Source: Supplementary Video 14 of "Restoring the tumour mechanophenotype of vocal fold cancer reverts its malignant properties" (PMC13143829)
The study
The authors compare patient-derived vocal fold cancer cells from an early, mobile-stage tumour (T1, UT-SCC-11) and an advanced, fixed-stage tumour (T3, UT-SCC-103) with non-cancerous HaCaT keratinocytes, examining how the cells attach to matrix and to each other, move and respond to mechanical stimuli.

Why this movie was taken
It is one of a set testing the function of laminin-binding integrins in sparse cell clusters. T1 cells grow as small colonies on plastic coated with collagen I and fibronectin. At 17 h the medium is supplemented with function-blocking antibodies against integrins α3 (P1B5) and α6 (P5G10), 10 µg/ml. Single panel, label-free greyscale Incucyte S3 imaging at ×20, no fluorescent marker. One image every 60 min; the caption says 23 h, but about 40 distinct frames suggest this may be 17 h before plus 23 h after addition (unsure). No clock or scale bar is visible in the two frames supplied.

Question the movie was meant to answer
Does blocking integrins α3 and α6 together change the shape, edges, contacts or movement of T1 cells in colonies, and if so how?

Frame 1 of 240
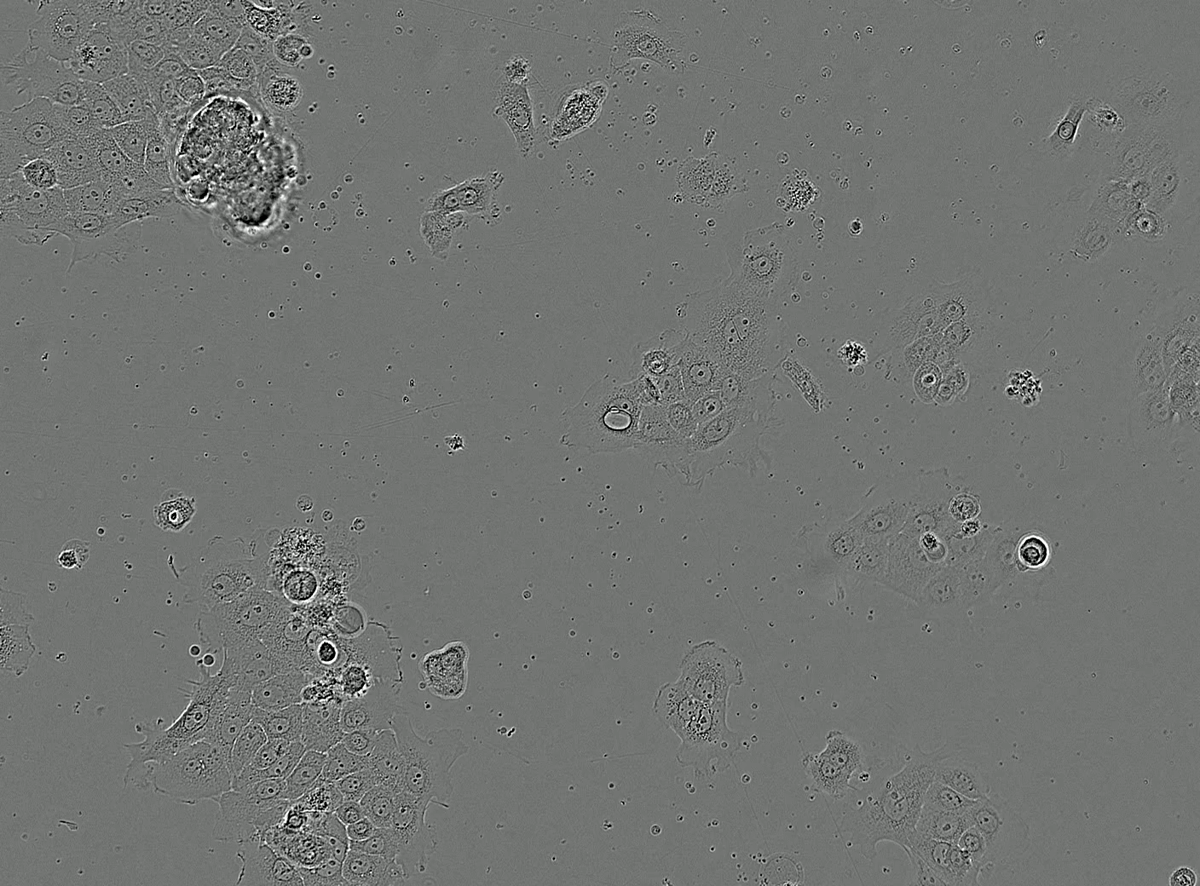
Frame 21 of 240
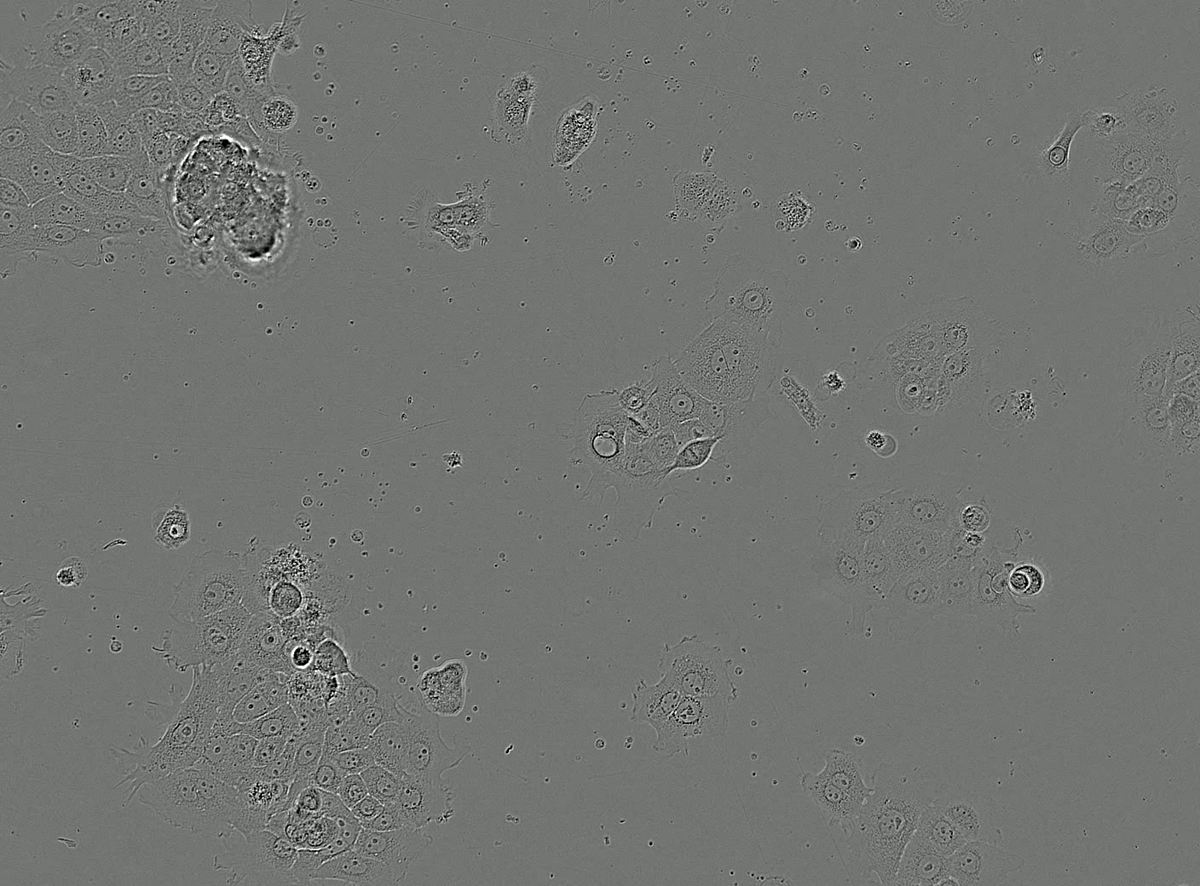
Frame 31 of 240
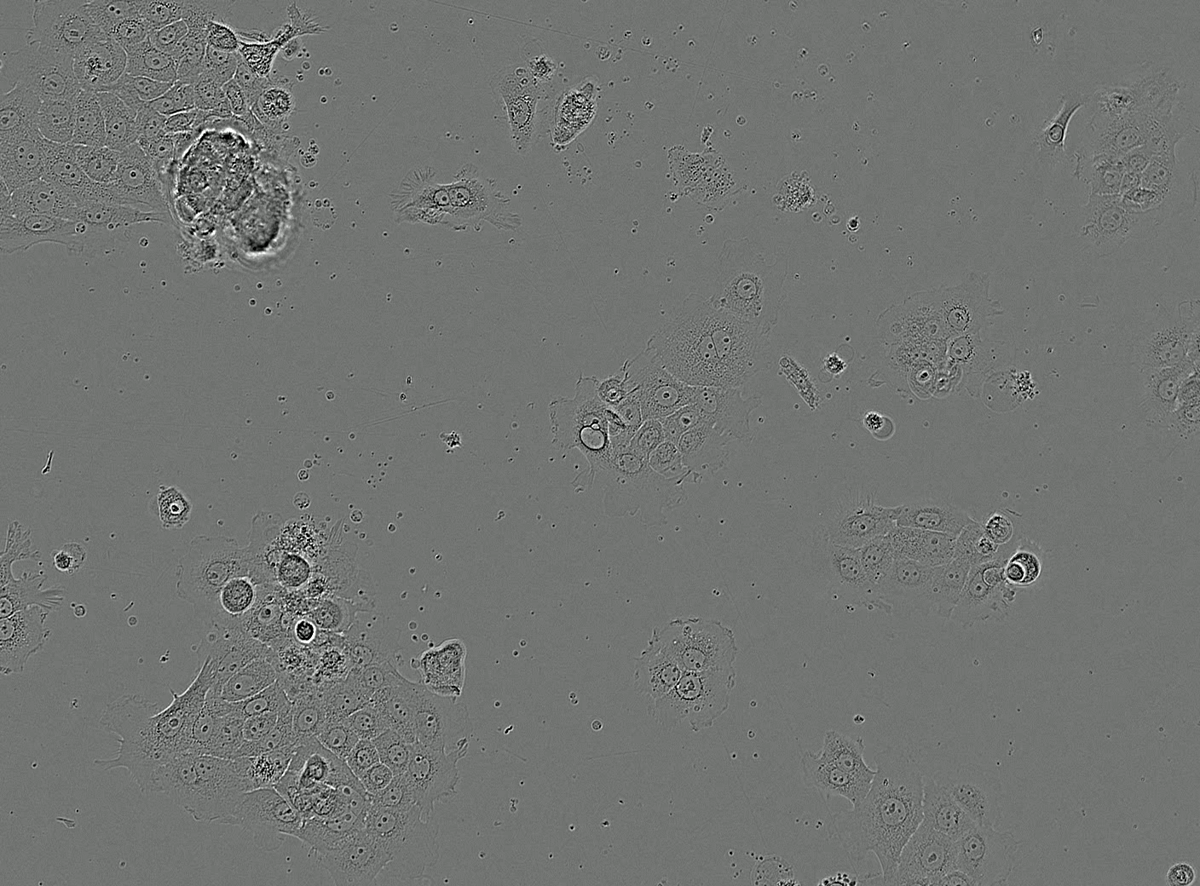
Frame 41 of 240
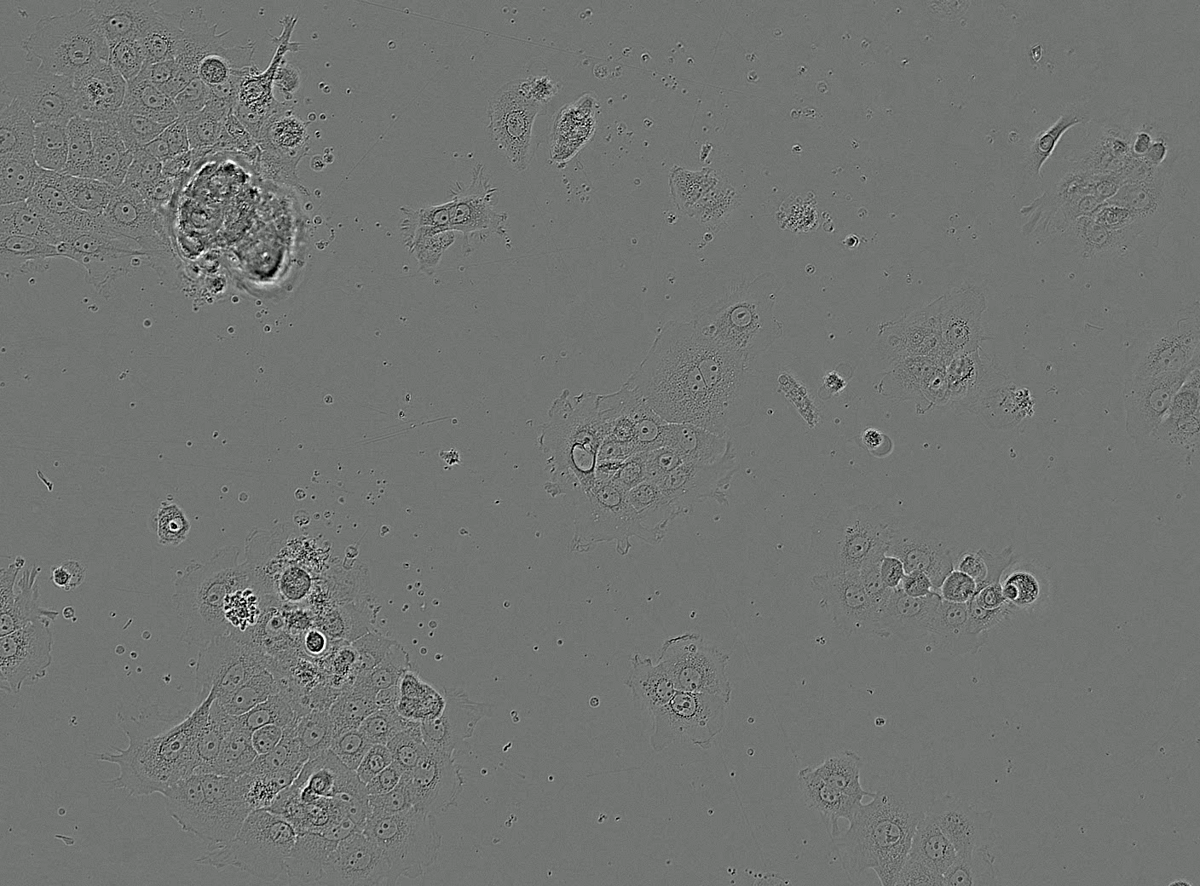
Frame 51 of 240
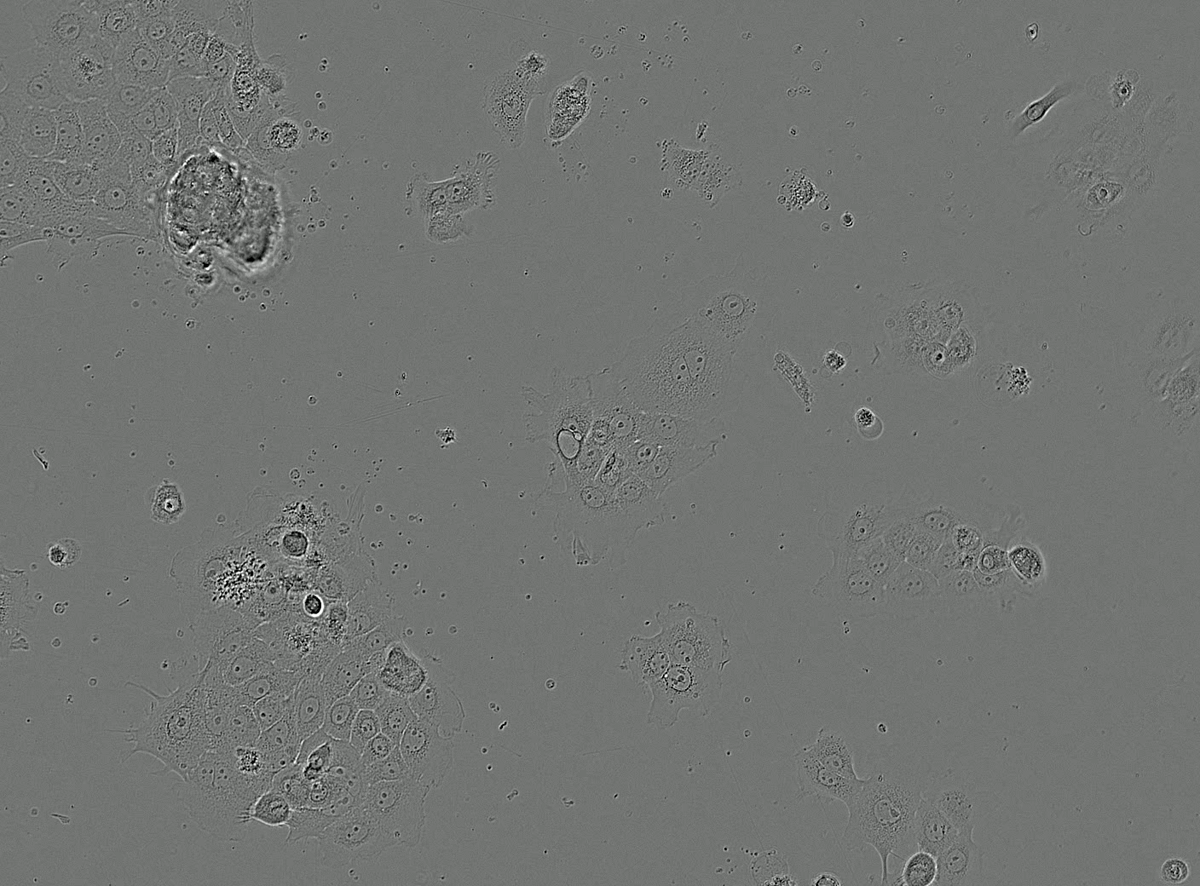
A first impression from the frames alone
The aggregate appears to turn slowly anticlockwise as one body. Seen: the smaller lobe points down and right at first (frames 1-41), sideways by about frames 91-121, and up and right from 161 onward. Small beads on the surface shift the same way, from the lower left (1-13) to the bottom (41-111) to the lower right (161-181). Two landmarks moving in one direction suggest rotation, not only reshaping. Inference: attached cells beneath or around it may crawl collectively and turn the mass, or the cohesive aggregate may rotate on the sheet. Established: confined epithelial groups and spheroids can rotate persistently. My notes described only compaction. Part of the turn spans the disturbed 151-161 step, so that part could be mechanical.

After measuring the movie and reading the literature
A clump of tumour cells slowly turns
One two-lobed clump of early vocal fold cancer cells at a colony edge turned roughly 46 to 58 degrees anticlockwise in the 15 hours before antibodies were added, then turned little; what turned it was not tested.

What could not be tested comes first. There is one aggregate, with no nuclear label, depth or untreated counterpart, so the cause of its motion is inference. The turn did not repeat as a persistent one-way motion in any of the five other movies opened.

The motion itself is real. A two-lobed clump of T1 cells sits at the edge of the upper colony; its smaller lobe swings from lower right to upper right and small rounded cells at its base shift the same way. Registering each hourly image to the next gave 58 degrees anticlockwise over the first 15 hours for the whole clump, 47 for the main lobe and 64 for the second; the method recovered a synthetic turn exactly. Block matching on the same images gave 46 degrees for that period. Of 15 steps 13 were anticlockwise, including 7 of 7 from h6 to h13 at 5.9 degrees per hour. The camera did not rotate in the 21 steps that could be fitted.

Several results limit this. One step was 6 degrees clockwise. The lobes differ by 17 degrees, so the clump also reshapes or slips. Patches of ordinary cells gave erratic angles that can sum to 77 degrees, so the argument rests on the steady run and the agreement of the lobes, not on the total.

The first reader feared the disturbed step at frames 151 to 161. It is unusable: the lobes read +9 and -9. But 58 of the 65 measurable degrees precede it. Afterwards the rate was 1.2 degrees per hour; it was already 2.0 in the two hours before, so integrin block cannot be credited.

Cells on the colony flank moved anticlockwise past the clump on average, and their motion correlated with the turning (r = 0.52, permutation p = 0.053). Dropping one step reduces this to 0.25, and between h8 and h11 the clump turned 21 degrees against about 4 from flank motion. Traction from cells under or within the clump is plausible but unseen.

Elsewhere, a smaller clump in Video 17 turned 29 degrees and came most of the way back, and none of three spheroids in Video 34 showed net turning, a weak test for round dark objects.

The source reports flocking T1 sheets; I found no rotation in its searched text, Fig. 3, Extended Data Fig. 4 or the supplementary tables. Rotation of cell-microgel aggregates on a substrate is in print. This is a single new case of a known behaviour.

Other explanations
1. Outline change only, rest fixed: main-lobe texture turned 47 deg, so not the whole story; the extra 17 deg of the second lobe does indicate reshaping or slip. 0.12. 2. Passive settling, fluid motion or parallax of a tall object: not excluded, and could explain single steps such as -6 deg; harder to fit to a 7 of 7 one-signed run. 0.2. 3. Medium-change artefact: 58 of the 65 measurable degrees precede it. 0.02. 4. Camera or plate rotation: rejected in 21 fitted steps. 0.01. 5. Antibody slowed the turning (a separate question): pre minus post 2.7 deg/h, bootstrap 0.7 to 4.6, but the rate was already 2.0 deg/h at h13 to h15, and no untreated aggregate exists for comparison; cannot tell.

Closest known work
Nearest opened: PMC13248798 (excerpts). Same: cells turn and translate aggregates on a substrate, measured by the angle of a line between two landmarks. Differs: cell-microgel aggregates, not a tumour clump on its own colony. PMC12442610 (excerpt): mentions persistent coherent rotation of RAB5A-expressing breast spheroids in 3D. PMC4686989 (excerpts): model in which cohesive stiff sheets keep rotating after confinement is removed. PMC9943890 (not opened, abstract in search): rotation of freely expanding T84 colonies; 2D colonies, no confinement. PMC13143829 (source, excerpts): flocking T1 sheets, no rotation found. Left as new: only the setting, one T1 vocal fold cancer clump turning at the edge of a colony.

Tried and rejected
Ellipse orientation from a texture mask: unstable, mask merged with neighbours. Summed angle alone: null patches reached -52 to +77 deg. Colony drag as sole driver: r falls from 0.52 to 0.25 without one step, and flank motion is too small at h8 to h11. Antibody arrest: slowing began before the medium change. Repetition: Video 17 clump reversed, 3 of 3 spheroids in Video 34 showed no net turn, the latter without a positive control.

